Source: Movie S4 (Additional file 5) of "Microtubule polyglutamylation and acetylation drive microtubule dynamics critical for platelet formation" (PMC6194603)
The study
The authors ask how microtubules and their chemical modifications (acetylation, polyglutamylation) contribute to platelet formation. Because megakaryocytes, the cells that make platelets, are hard to work with, they use D723H cells: Chinese hamster ovary (CHO) cells expressing a partially activated mutant αIIbβ3 integrin. Earlier work showed that on fibrinogen these cells put out long, thin, proplatelet-like extensions with swellings at their ends.

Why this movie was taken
It is part of the basic description of the cell model. A living D723H cell was incubated overnight with SiR-tubulin, a fluorescent dye that labels microtubules (shown in white), then left to spread on fibrinogen for 16 h. Single panel, high-speed wide-field fluorescence, one frame every 2 s. The printed clock runs from 0 to 58 s over 30 frames, although the caption says 2 min. Scale bar 10 µm. The caption says a swelling is filmed, but no label in the frames points to it. No drug or gene depletion is mentioned.

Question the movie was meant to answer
How are microtubules arranged in a swelling of a D723H cell, and does that arrangement change over about a minute?

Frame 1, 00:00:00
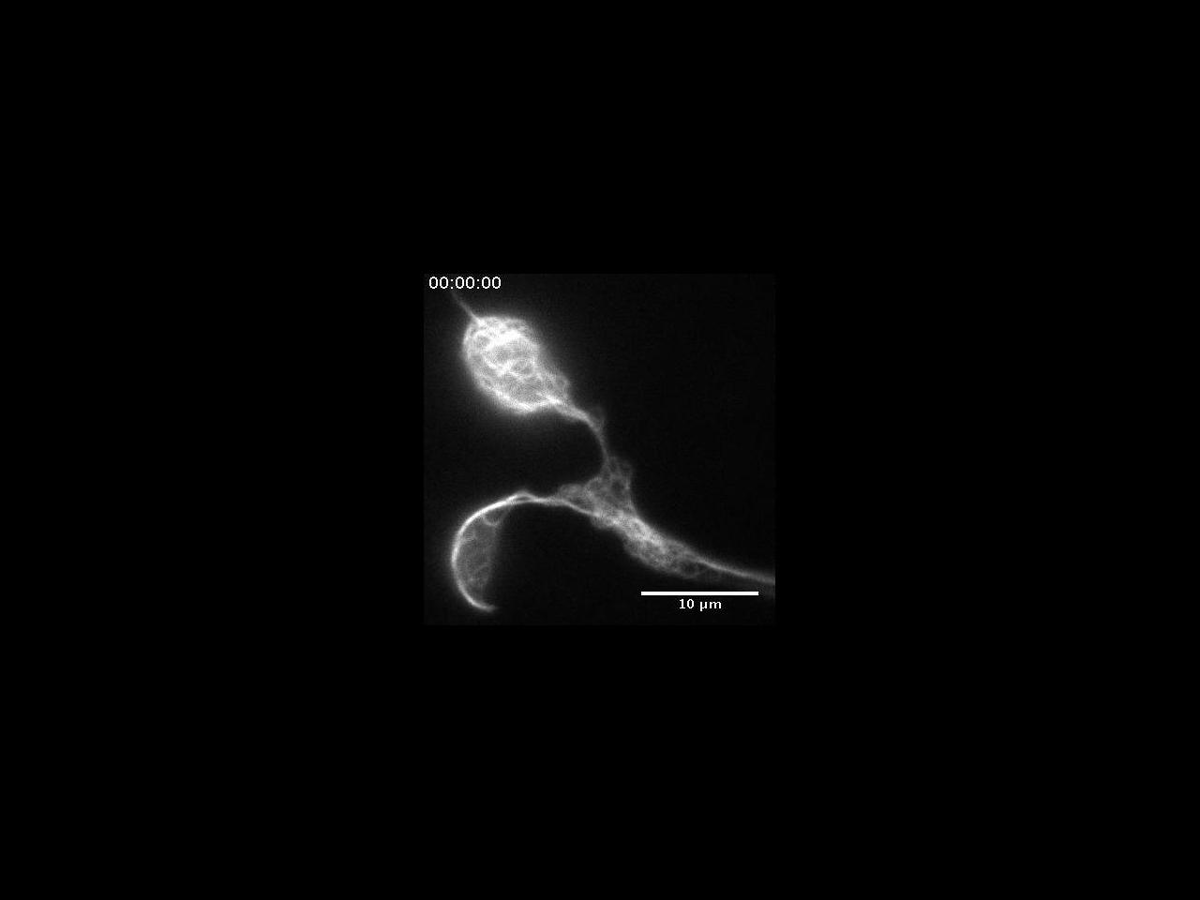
The D723H cell has built a branched, proplatelet-like arbor whose skeleton is microtubules, seen here through SiR-tubulin, a taxane-based dye that binds polymerised tubulin. Its partially activated αIIbβ3 integrin engages fibrinogen, and over 16 h that signal has led the cell to remodel into thin shafts with swellings. In megakaryocytes, microtubule bundles run along such shafts, dynein-driven sliding helps lengthen them, and bundles loop back at the tips, foreshadowing the platelet's marginal band. This movie asks whether a swelling holds a similar array, and whether it is rearranging or static over a minute.

At this moment the arbor is already formed, and its parts organise microtubules differently. In the curved terminal swelling, a thick bundle continues from the shaft and hugs the convex edge as an open arc, while finer, curving microtubules cross the interior; no complete ring is evident. The rounded swelling, about 10 µm long, instead holds a dense mesh of looping bundles, and a fine process leaves its far end, so it may not be a true tip. Between them, the branch point splays into a looser network. The curvature suggests bundles bending under membrane confinement, but one frame cannot show sliding or growth, and the dye itself may dampen dynamics.

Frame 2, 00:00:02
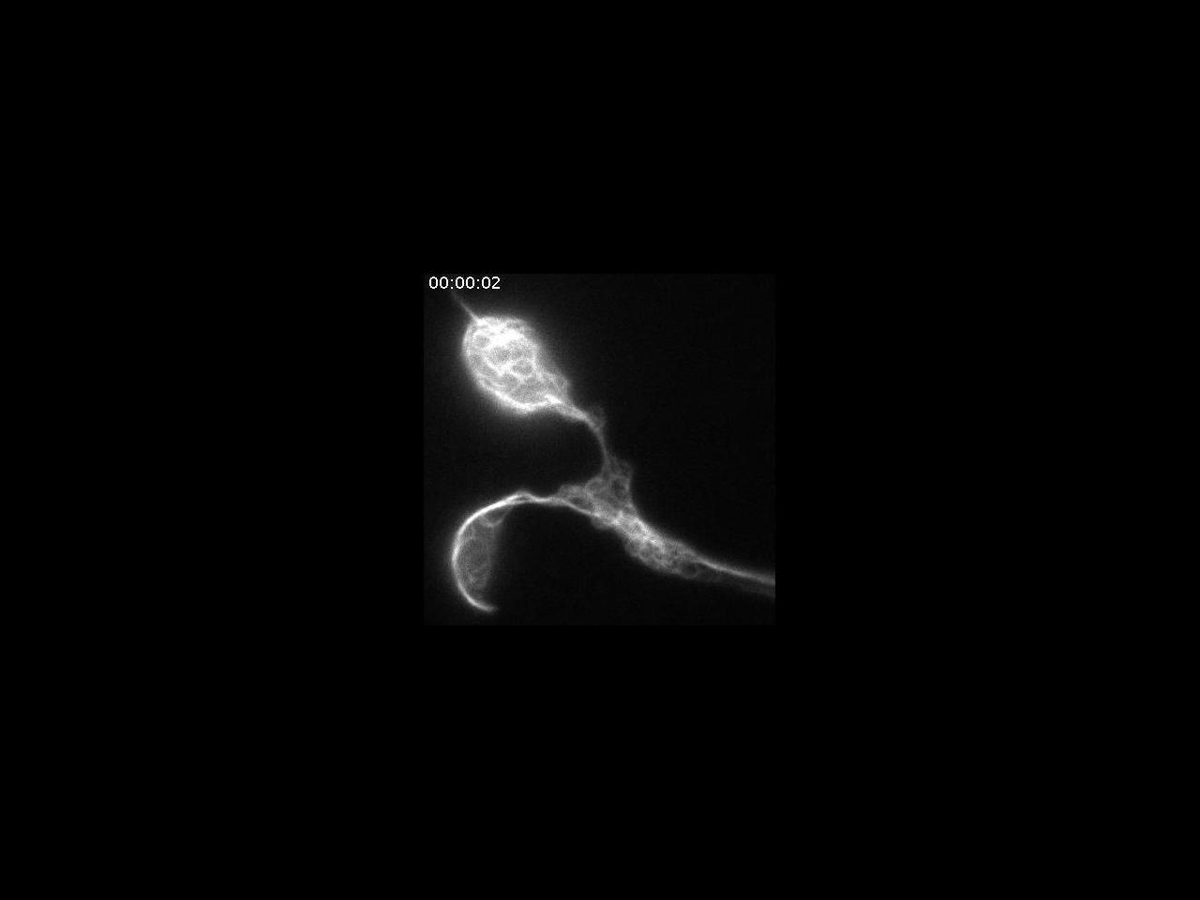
The arbor's load-bearing microtubules hold still while its finer mesh already looks different after 2 s. The thick bundle along the convex edge of the curved swelling keeps the same arc and end point, and the shafts and branch point keep their paths, as expected of bundles that are cross-linked and anchored along their length.

Inside the widened shaft below the branch point, and more faintly within the curved swelling, the thin microtubules trace a somewhat different set of loops. Microtubules typically grow about 0.1-0.3 µm per second, so in 2 s polymerisation could shift a tip by only about half a micrometre. Bending or motor-driven sliding of existing filaments is therefore a plausible contributor. The dark gaps in the rounded swelling's mesh stand out more clearly but stay in place; they may be organelles or vesicles that exclude microtubules. A small focus shift could also sharpen such detail, so real rearrangement needs to persist in later frames.

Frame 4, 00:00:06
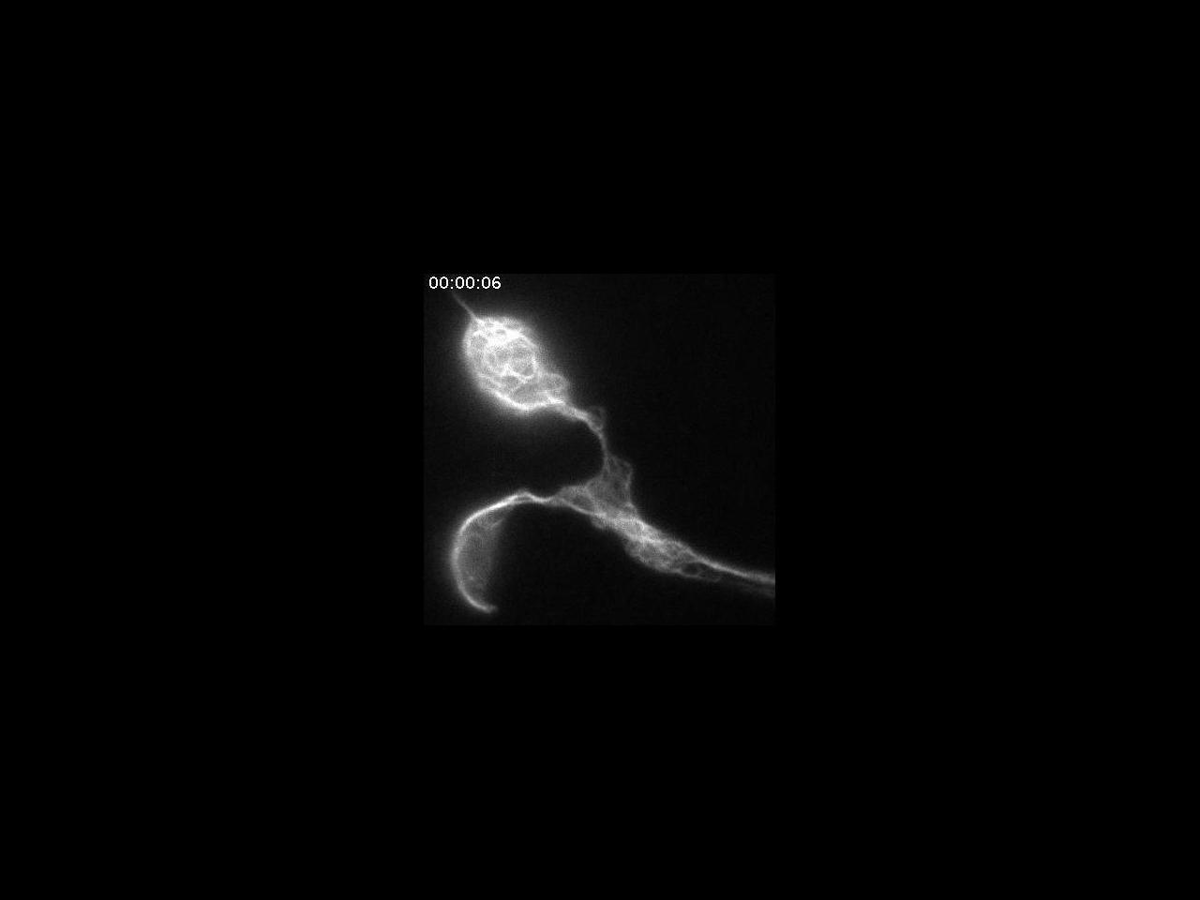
The fine microtubules keep remodelling while the thick bundles hold their overall layout. Part of this change is optical: between 2 and 4 s the curved swelling blurs all at once, its lower edge bundle widening from about 0.65 to 0.85 µm, while the widened shaft sharpens, as a step in focus would do. The thin loop that left the edge bundle near the neck is still curved at 4 s and becomes a short oblique strand at 6 s. That is probably a flexible filament or small bundle bending or sliding, though depolymerisation or movement out of the focal plane would look similar.

Small rings at the branch point give way to haze with an outlined edge. In the rounded swelling, which stays equally sharp, strands now border a dark gap just inside the thick edge bundle on most sides, gaps open near the far process and a loop stands out beside the neck, so not all gaps stay fixed as I suggested. The edge arc keeps its end point and shows no progress toward closing into a ring.

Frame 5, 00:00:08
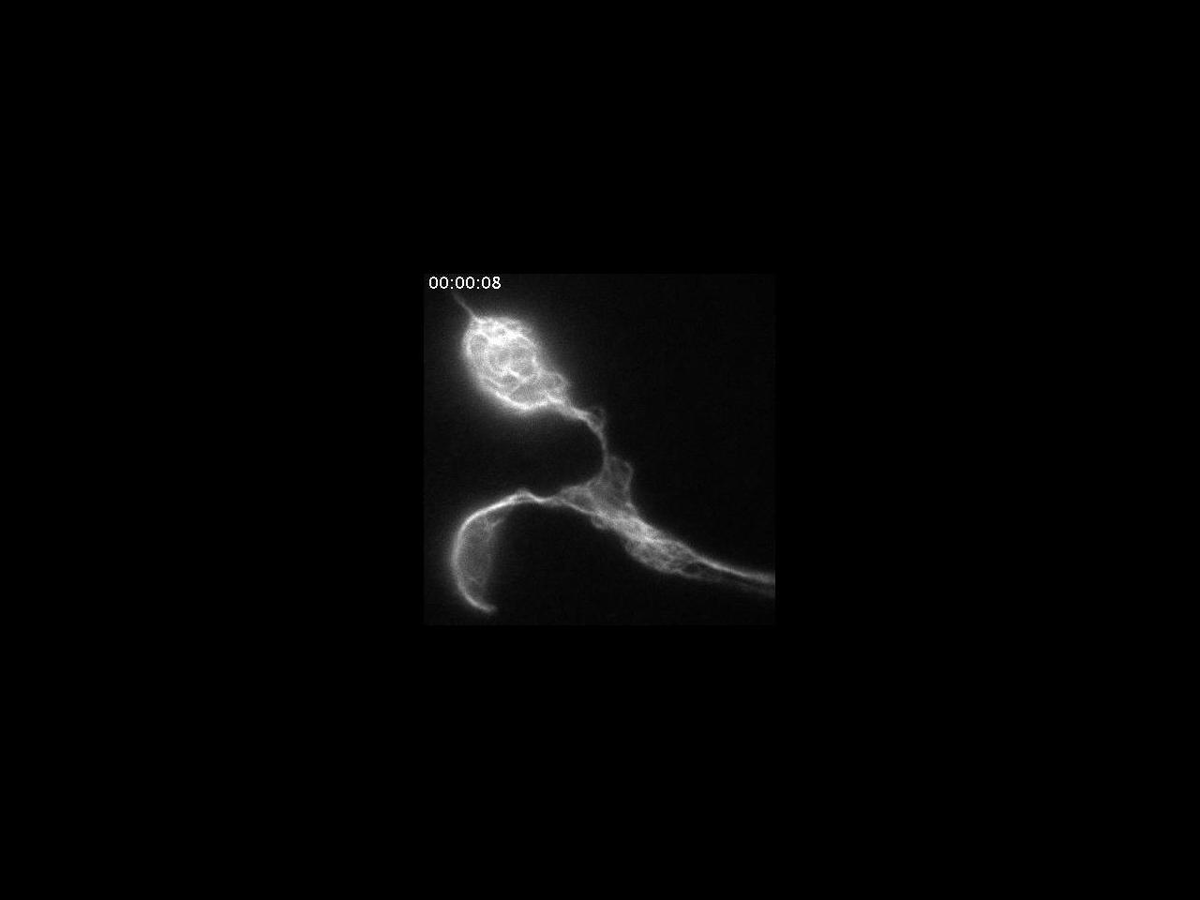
The thin microtubules go on shifting between the thick bundles, but these 2 s bring only local changes, and the overall array holds. In the rounded swelling, the round loop in the half nearer the neck loses its crisp outline, while strands just inside the thick edge bundle and around the gap near the far process stand out. The lobe beside the neck now shows finer internal strands. Flexible filaments bending, perhaps pushed by motors, could do this, but so could a slight change in focal depth.

In the curved swelling, the oblique strand near the neck now looks hooked, and a faint line continues along the concave side. That weakens the case for depolymerisation at 6 s: part of the fading was probably focus. This line lies opposite the edge bundle, yet it is too faint to call the closing side of a ring, and the arc's free end has not advanced.

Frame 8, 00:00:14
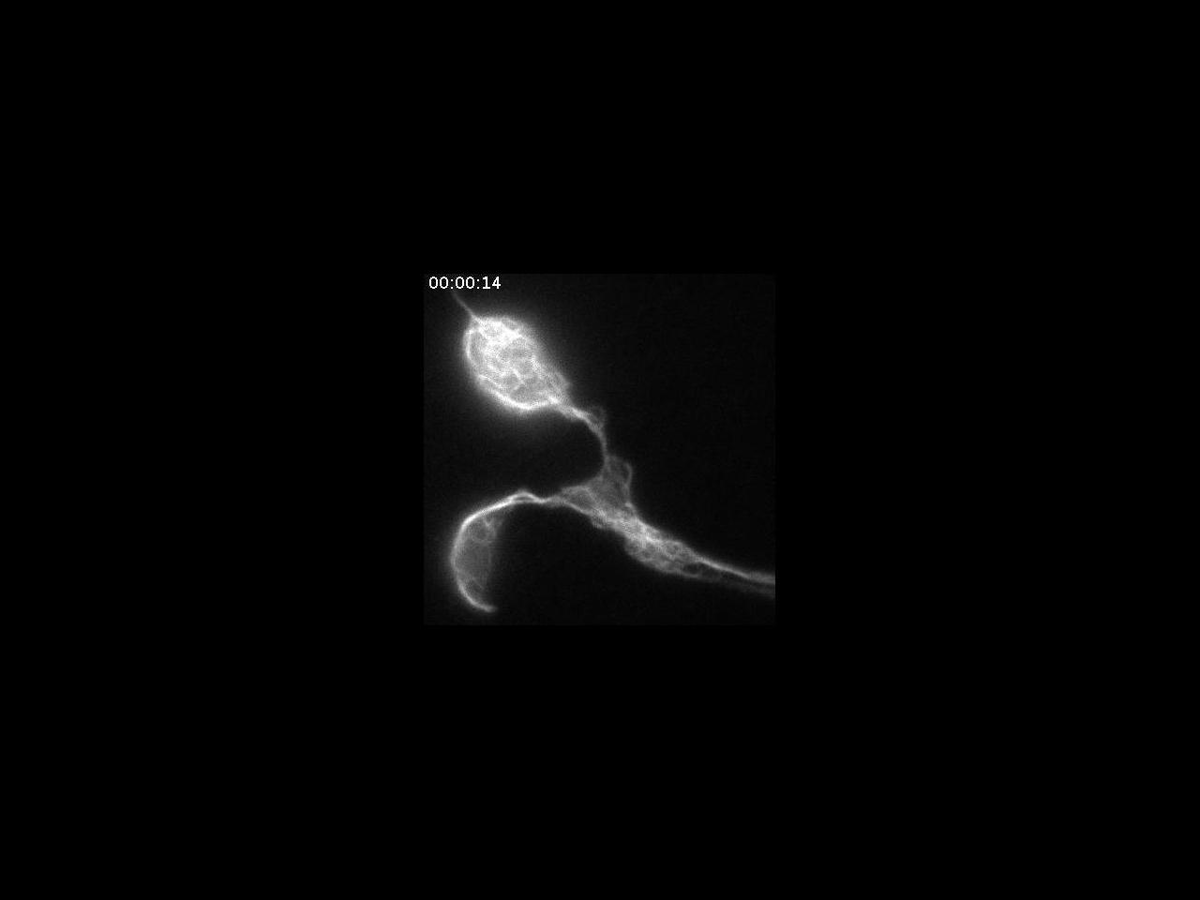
The thin microtubules inside both swellings keep bending into new shapes while the thick bundles hold their course, and here a few changes build over several seconds rather than flickering. In the rounded swelling, the gap near the far process lengthens along the edge from an oval of about 1 µm into a slot nearly 3 µm long, and the bundle bordering it becomes a sharper line by 12-14 s. The lobe beside the neck loses its bulging outline over the same period. Filaments pushed aside by motors or moving organelles could do this, though a tilt in focus could contribute.

The gap just inside the thick edge bundle gains a rounded rim at 10 s, while the loop deeper beside it, crisp at 6 s, grows fainter. By 14 s strands cross at the gap's neckward side, but the gap stays where it was. In the curved swelling, the hooked strand becomes a forked figure and then borders a small loop, which fits bending better than simple shortening. The edge arc's free end still has not advanced.

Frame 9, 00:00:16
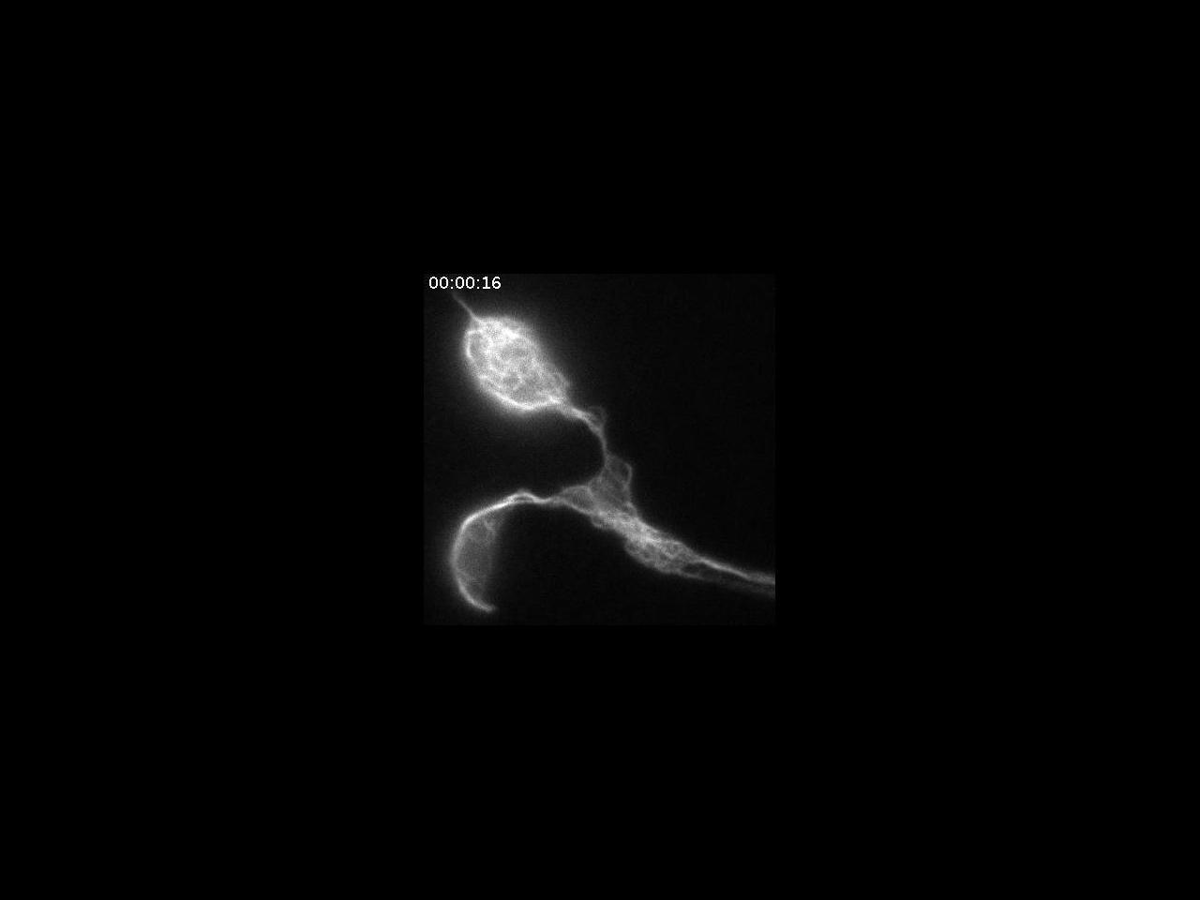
The thin microtubules keep shifting around a stable frame of thick bundles, and the main change in the rounded swelling has held. The gap near the far process is still a slot nearly 3 µm long, bordered by a bright edge bundle that hooks over its end, so the lengthening of the last few seconds was not just a flicker. Nearer the neck, the crossing strands soften and the small rounded gap just inside the edge bundle remains, as flexible filaments bending back and forth around a fixed space would produce.

At the branch point, strands outlining the pocket toward the curved swelling become crisper, and the long gap in the widened shaft is more clearly bordered. In the curved swelling, the small loop near the neck softens but its dark centre and the strand along its inner side remain, so the filaments there have probably bent or drifted slightly out of focus rather than come apart. The edge arc ends where it did before, so the array shows no sign of closing into a ring.

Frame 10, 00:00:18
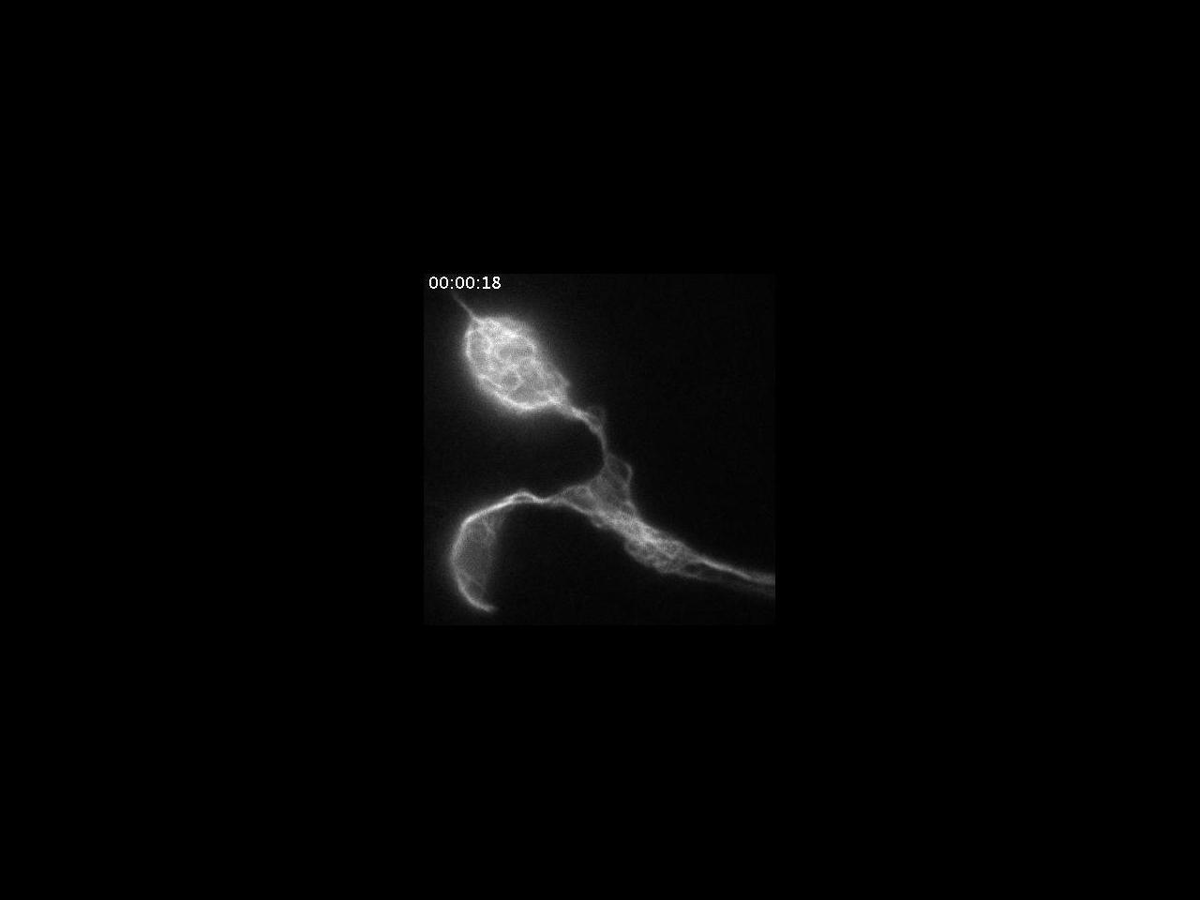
The rounded swelling's microtubules keep a recognisable layout of loops around stable gaps, with only modest bending in these 2 s. The small rounded gap nearer the thick edge bundle stays in place and regains an angular rim. The softening I noted there at 16 s was therefore probably mostly focus, not loss of filaments. A broader gap deeper inside is now bordered by a strand that curves around its end, and a thin strand separates more clearly from the inside of the edge bundle. Such gaps could be organelles or vesicles that the filaments bend around, but tubulin labelling alone cannot show that.

Near the far process, the edge bundle keeps both its path and its bright hook over the end of the slot, which argues against shortening or sliding of the whole bundle. In the curved swelling, the arc looks softer and a fine oblique strand shows near its free end. That end has not advanced, so there is still no ring closure.

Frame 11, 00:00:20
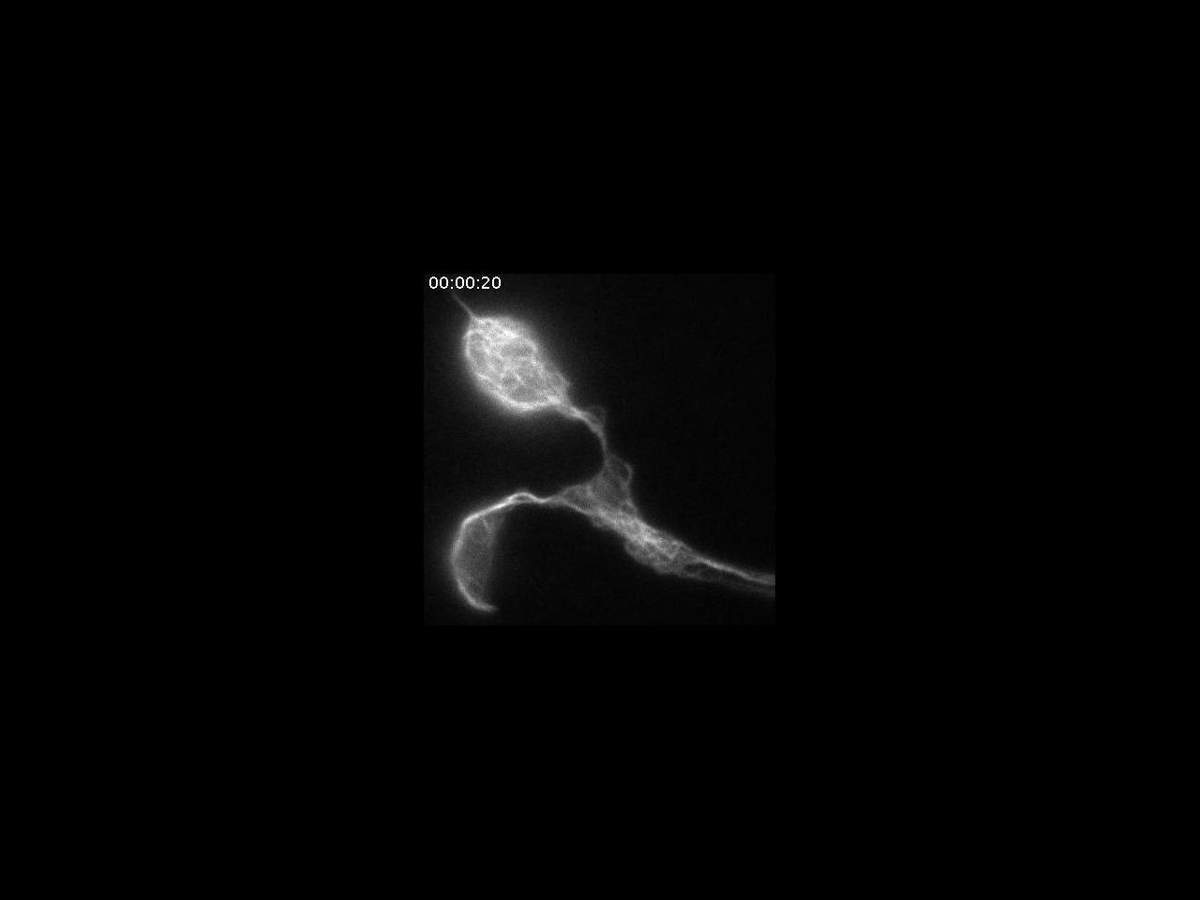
The thin microtubules keep flexing within a fixed frame of thick bundles. In the rounded swelling, the small gap near the edge bundle stays put, but the strand forming its neckward side changes from an angular bend to a straighter oblique line. A filament or small bundle relaxing from a bend would do this, and so would a different strand coming into focus. The broader gap also persists, so these openings outlast the shape of the strands around them, as expected if something such as an organelle keeps microtubules out.

The edge bundle's hook near the far process keeps its brightness and position, so this part of the frame stays anchored while strands inside it flex. In the widened shaft, small loops blur while the long gap gains a clear rounded end. In the curved swelling, the short strand near the neck sharpens into a narrow V along the inner side of the small loop, and the fine strand near the free end dims, while the arc stays open.

